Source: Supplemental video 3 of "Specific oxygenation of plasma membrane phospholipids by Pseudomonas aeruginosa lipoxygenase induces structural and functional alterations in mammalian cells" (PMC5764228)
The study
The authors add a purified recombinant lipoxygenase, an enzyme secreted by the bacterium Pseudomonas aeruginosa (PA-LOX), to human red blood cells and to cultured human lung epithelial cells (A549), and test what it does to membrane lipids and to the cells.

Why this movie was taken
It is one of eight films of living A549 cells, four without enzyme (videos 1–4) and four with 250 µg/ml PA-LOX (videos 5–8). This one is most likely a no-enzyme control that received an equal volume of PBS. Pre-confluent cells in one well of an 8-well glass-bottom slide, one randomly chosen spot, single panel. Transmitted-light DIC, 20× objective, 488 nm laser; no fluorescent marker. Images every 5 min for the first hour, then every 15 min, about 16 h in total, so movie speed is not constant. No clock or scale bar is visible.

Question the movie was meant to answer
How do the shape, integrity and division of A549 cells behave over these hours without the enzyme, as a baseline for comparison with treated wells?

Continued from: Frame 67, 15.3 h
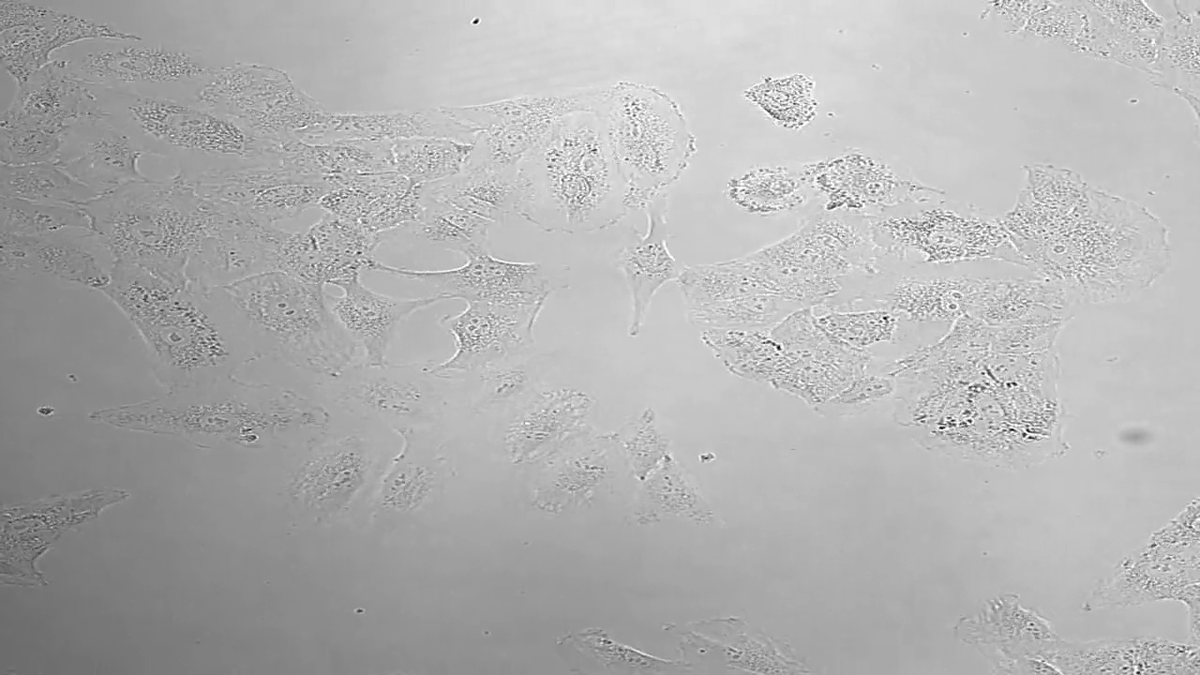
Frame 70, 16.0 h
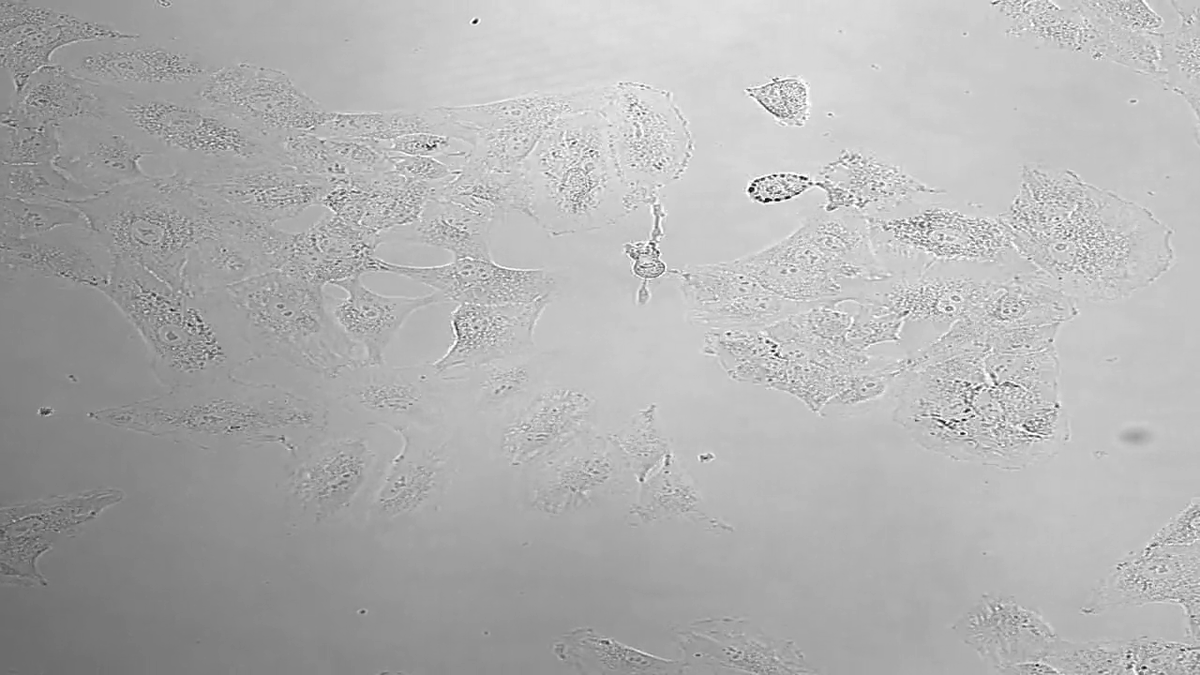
Division continues to the end in this probable control: two more A549 cells complete it and a third looks close. In the middle of the right island, a granular cell compacts by 15.5 h, is two-lobed at 15.8 h and has become two flattening bodies with new margins at 16.0 h. A compact cell in the left island's upper middle likewise is two bodies with a gap between them by 16.0 h.

The spindle-shaped cell loses its spread form and is a small ball on beaded tethers by 15.8 h. At 16.0 h a smooth round body sits against a lobed one, much as earlier daughters looked just after splitting, so early cytokinesis fits best. The bodies are not yet separate, so mitotic blebbing or the start of death is not excluded.

At the right island's inner upper edge, one of two joined cells present since the start contracts to an oval by 15.8 h, its granules crowded at the rim and a strand still tying it to its neighbour. Rim granules also preceded division in the large left-island cell, so mitotic entry is the likeliest reading, though early stress is possible. Other cells stay flat, without visible lysis.

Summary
A549 cells cycle between spreading and dividing. Flat cells hold the glass and their neighbours through adhesions and probably extend actin-driven lamellae. To divide, a cell draws in its margins, leaving strands that are probably retraction fibres, splits, and usually re-spreads over part of its old footprint, often within an hour. At 0 h loose islands were flat and attached. The first division came at about 0.7 h by label, and others followed throughout, with close groups near 10.2–10.7 h and 12.8–14.1 h: about two dozen apparent events, including several at the field edges. The early labels overstate elapsed time, because images are about 5 min apart until 3.0 h and about 15 min apart afterwards; the first split was only about 15 min into filming and the whole film lasts about 15 h. Between divisions, cells extended lamellae, withdrew tails and remade contacts. At 16.0 h most cells were flat, while the spindle-shaped cell was a round body against a lobed one, probably in early cytokinesis.

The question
If this is the PBS well, the baseline is clear in outline: A549 cells stay attached, change shape reversibly, and keep dividing without visible lysis. Frames at 0.0, 9.5, 13.2 and 16.0 h show persistent islands; 2.3–3.2 h and 9.5–10.7 h show rounding, splitting and re-spreading. Transient rounding alone is therefore not a sign of injury. The answer is partial: one field is shown, chromosomes are unresolved, and the treatment is inferred from file order, which the companion films do not confirm. Two films that this order assigns to the enzyme also show attached, moving cells, and in one of them a cell clearly divides; one film it assigns to the controls shows a nearly static field with balloon-like blebs. Healthy looks therefore do not by themselves identify this well as a control. Intact outlines cannot exclude small membrane leaks or lipid oxidation, and two rounded cells at 16.0 h have unfinished fates. An enzyme effect needs films with confirmed treatments.

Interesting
First, granules formed a ring in the large left-island cell at 9.5 h, before it split by 10.2 h, and crowded the rim of a left-island oval at 13.7 h, before it split by 13.9 h. The oval at 16.0 h looks similar, so it is probably entering mitosis; early stress remains possible. I am fairly confident about the first two cells and moderately so about the third. Chromatin and lysosome or lipid-droplet dyes, with longer filming, would test this.

Second, the isolated triangular cell was clearly two bodies at 10.2 h but looks almost like one at 13.2 and 16.0 h. A faint boundary in some frames favours tightly apposed daughters; late failure of cytokinesis, leaving a binucleate cell, is less likely but not excluded. Confidence is low to moderate. Membrane and nuclear labels would decide.

Third, five cells split between about 10.2 and 10.7 h, in separate places. This could reflect partial cycle synchrony, perhaps from plating or medium change, but chance clustering is possible. Confidence is low. FUCCI cell-cycle reporters and division timing across many fields and wells would test it.

